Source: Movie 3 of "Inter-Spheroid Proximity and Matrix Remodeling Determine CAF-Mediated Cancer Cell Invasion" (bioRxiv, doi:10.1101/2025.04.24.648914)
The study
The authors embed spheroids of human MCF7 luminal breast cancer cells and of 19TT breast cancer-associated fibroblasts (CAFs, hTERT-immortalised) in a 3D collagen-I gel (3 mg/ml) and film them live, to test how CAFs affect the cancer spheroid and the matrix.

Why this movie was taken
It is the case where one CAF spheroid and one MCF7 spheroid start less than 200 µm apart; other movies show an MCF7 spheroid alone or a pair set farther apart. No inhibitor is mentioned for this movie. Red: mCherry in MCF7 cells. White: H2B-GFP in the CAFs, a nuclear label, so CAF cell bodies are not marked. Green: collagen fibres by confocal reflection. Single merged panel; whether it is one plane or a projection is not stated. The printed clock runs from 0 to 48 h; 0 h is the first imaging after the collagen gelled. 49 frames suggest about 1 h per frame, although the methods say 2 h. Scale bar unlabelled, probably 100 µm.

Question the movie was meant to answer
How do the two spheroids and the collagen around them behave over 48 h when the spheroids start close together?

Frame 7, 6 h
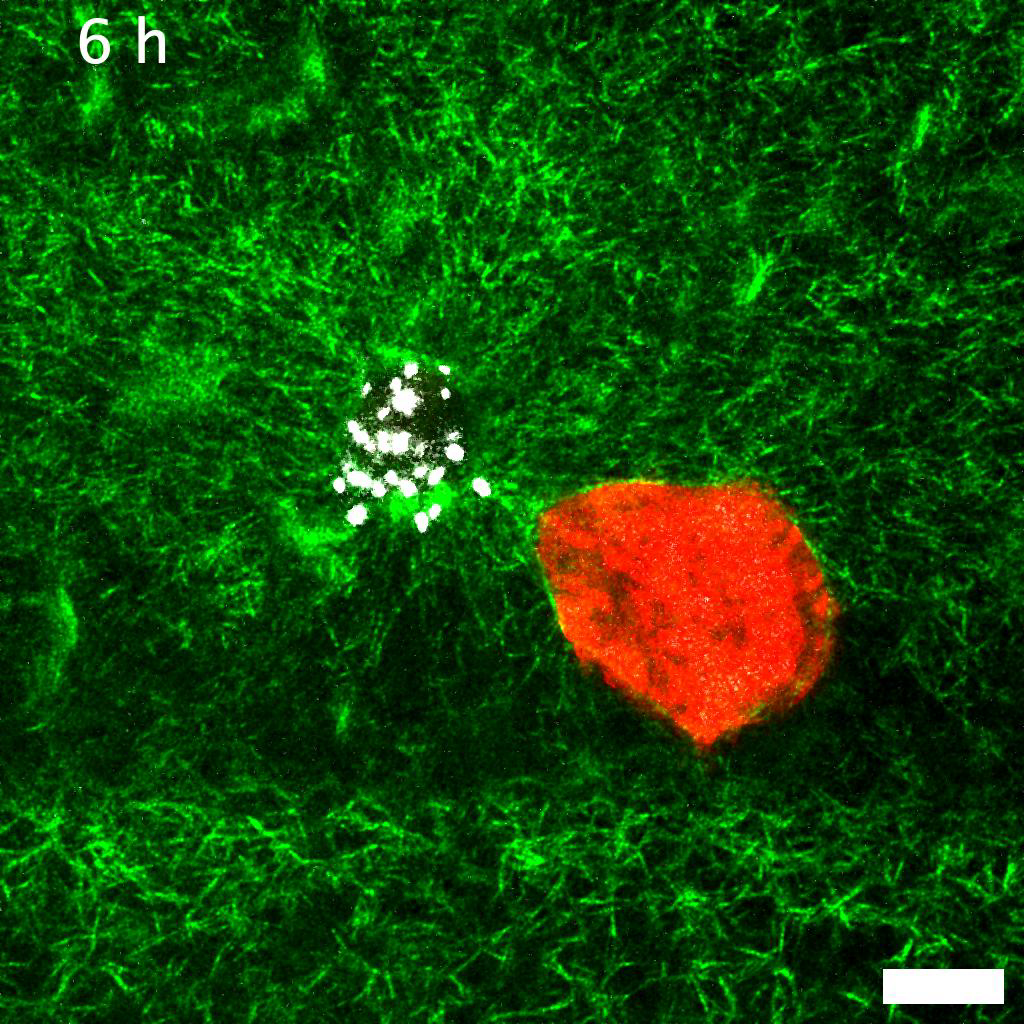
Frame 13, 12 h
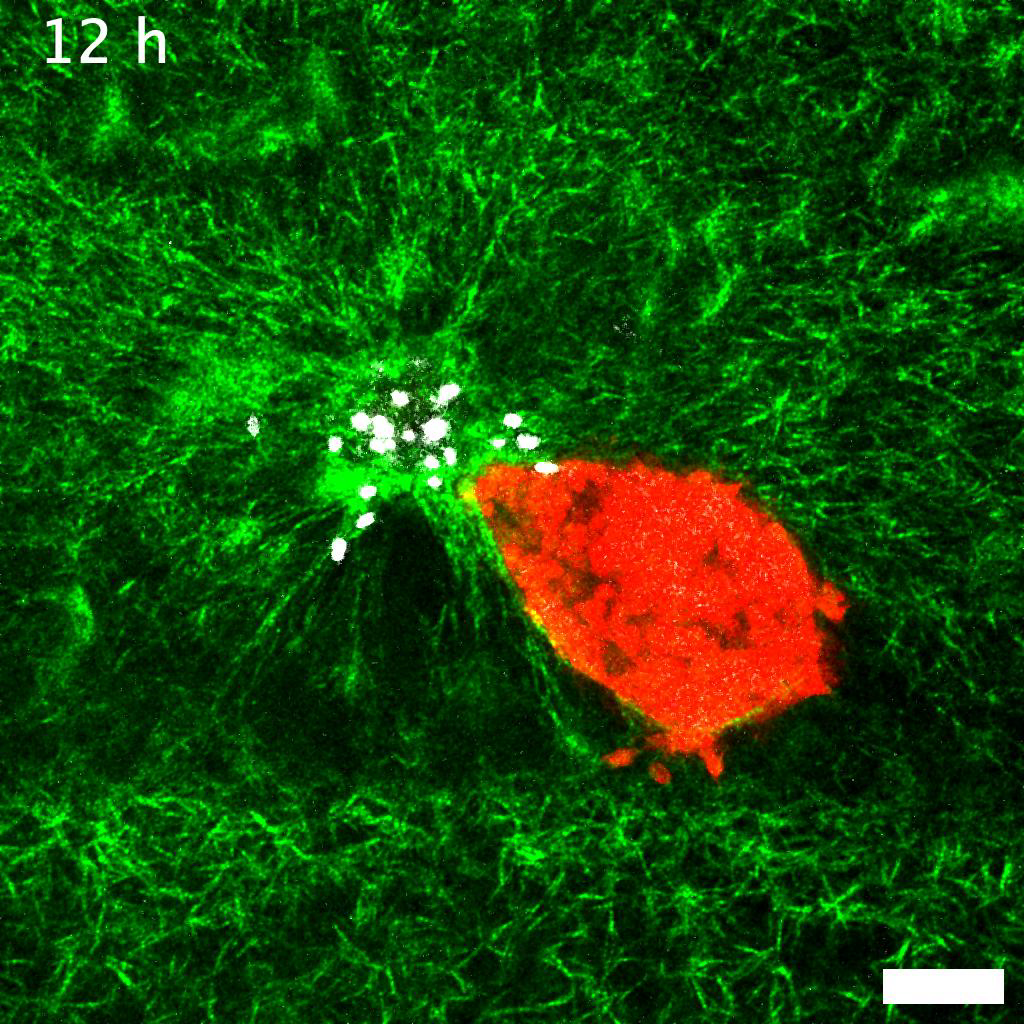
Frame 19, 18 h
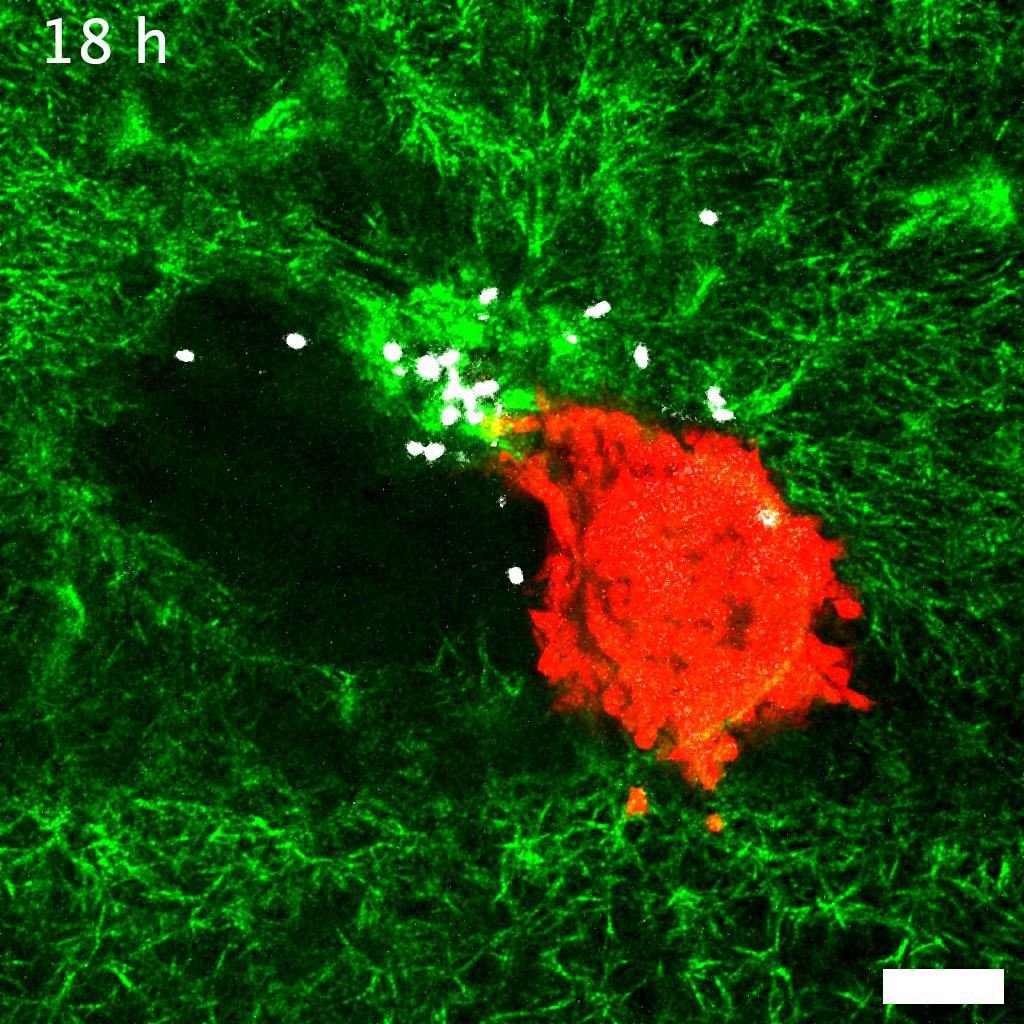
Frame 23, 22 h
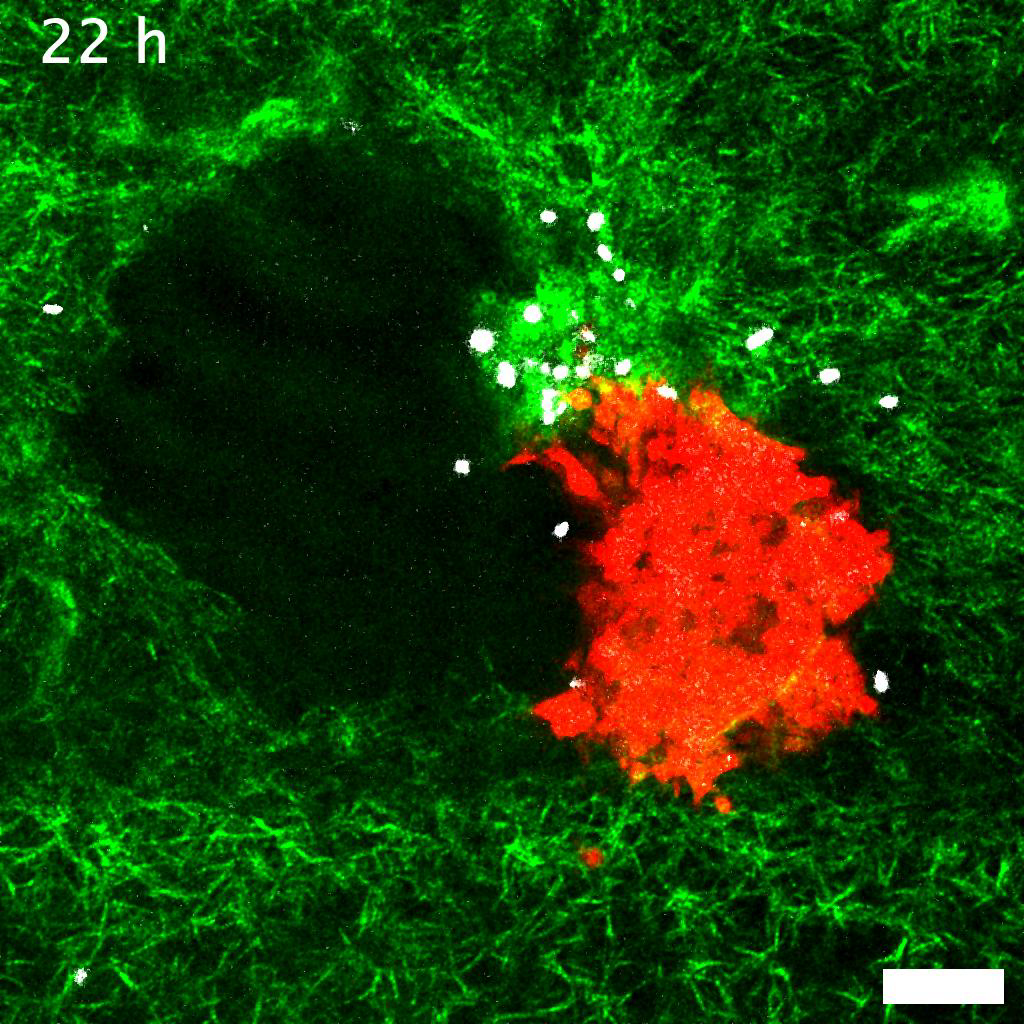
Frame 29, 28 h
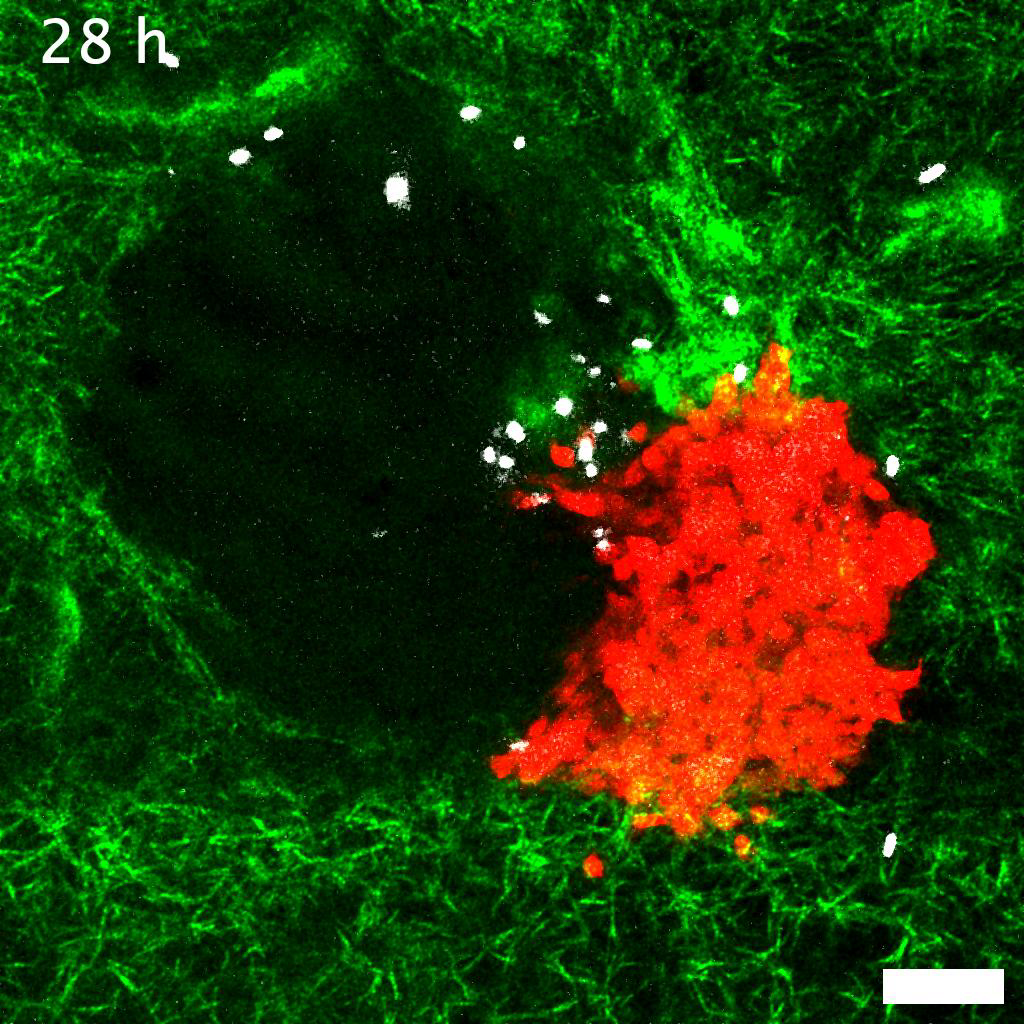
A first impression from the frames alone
The spheroid splits mechanically into a rounded core and a stretched outer strip of cells. From 13 to 18 h a dark curved cleft runs parallel to the cavity-facing flank. It separates a more rounded body from an outer strip of MCF7 tissue still strung between the CAF-held tip and the lower lobe. By 16-18 h the strip's free edge is smooth and concave, as expected for a tissue edge under tension, and by 19-22 h it frays into strands, one of which lets go. Inference: the rim carries the CAF load while the core relaxes, so the loose cavity-side mesh may begin as delamination of the outer layer rather than as general loss of cohesion.

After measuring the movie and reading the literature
A dim line in one tumour spheroid opens
In one breast cancer spheroid, a dim line that was already inside it darkens over about five hours after collagen along its flank disappears, and the thin strip of cancer cells outside the line then narrows and breaks up; a second spheroid that lost its flank collagen did not do this.

The tests that matter most could not be run: no force measurement, no cutting, no 3D data. The one test available went half against the mechanism: flank collagen was lost in two opened spheroids beside a cavity, and only one of the two then showed a cleft. Everything below is one spheroid.

What is seen. Collagen builds along the MCF7 flank facing the fibroblasts until 11 h, then falls steeply between 12 and 13 h (148 to 71) and is mostly gone by 14-15 h. Inside that flank lies a line of dim patches. It darkens from about 155 to 115 by 18-19 h when found without hand anchors, while the opposite flank reads 155-191; a hand-anchored trace falls to 97-101, below all 60 random dark paths. Outside it, a strip of cells narrows and, by 21-23 h, has broken between an upper strand near the fibroblast clump and a lower lobe.

What needs correcting. The line can be followed by eye from 2-4 h, so it did not arise at 13 h, and at that time it was no darker than the opposite rim. The edge is smooth and concave in frame 17 only, and it had flattened hours before the collagen loss. The strip does not thin steadily (46 px at frame 19). Interior tracking depends on the window: 33-59 px toward the fibroblasts by frame 13, slowing before collagen loss in two of three windows, and 11-34 px back by frame 24. No prompt recoil is seen, so 'the core relaxes' is neither shown nor excluded. Red is saturated and the cleft never reaches background.

I favour a pre-existing dim or loose line that widened as the flank lost support, with the outer strip breaking (0.45). A dim region exposed by out-of-plane motion is a strong rival (0.3): z-steps are 20 um, and Fig. S3 shows collagen moving between planes within hours. An apron over the old surface (0.15) resembles Movie 8. Tension and load transfer are inference only.

The source shows this movie at 0, 12, 24 and 48 h and reports deformation, degradation and collapse. Opened papers have fibroblasts widening gaps in basement membrane and stromal cells promoting single-cell detachment. Only the sequence in this spheroid is left as new.

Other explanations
(1) Optical: a dim-mCherry or low-density region, or tissue leaving the plane, with no mechanical separation (0.3). For: line visible from 2-4 h and no darker than the opposite rim then; signal never at background; dim lines in control spheroids; z-steps of 20 um, 0.3 NA; Fig. S3 shows collagen moving between planes within 1.5-4.5 h, so the collagen loss may itself be partly out-of-plane movement. Against: darkening to 97-115, then physical break-up of the strip; cavity persists in the same plane.
(2) Apron: cells spreading past the original surface, the seam being that surface (0.15). For: seam end points to the collagen arc; Movie 8 apron. Against: the outer tissue lay inside the smooth outline at frames 3-5.
(3) Local active migration or rearrangement of the rim cells into the cavity, without load (0.05-0.1). For: protrusive edge after frame 18. Against: nothing decisive.
(4) Unlabelled CAF bodies in the seam (<0.05): no nuclei seen in it in frames 14-18, though nuclei lie beside the flank in 19-23.
(5) Stage or plane jump as whole cause (<0.05): a check.

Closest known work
Nearest opened: the source preprint 10.1101/2025.04.24.648914 (same movie; deformation, degradation, collapse). PMC5640679 (opened, passages): CAFs pull and widen pre-existing gaps in basement membrane, myosin-II dependent and MMP-independent; same notion of pre-existing weak points, but in matrix. PMC10585335 (opened, passages): stromal cells reduce spheroid pull on collagen and promote detachment of single cells; no strip or fracture in the passages read. Not opened, abstracts only: PMC4896628, PMC11069407, PMC6137025. What is left as new: the hour-by-hour sequence in one spheroid, a dim line that darkens after flank collagen loss, then strip narrowing and break-up. Seven searches, a limited search.

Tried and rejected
First null-path script returned nothing, rewritten. Unsupervised dim-line detector fired as often in controls and was 0 in some cleft frames; not evidence for the finding. My earlier reading that core transport ended with collagen loss and the core stayed put is withdrawn: three tracking windows disagree, although the tracker recovers imposed shifts exactly. My earlier strip width of 78 to 21 px used a hand-read seam; the anchor-free values are smaller and not monotonic. Collagen loss as sufficient cause rejected by Movie 8. Gross stage or focus jump rejected as whole cause.

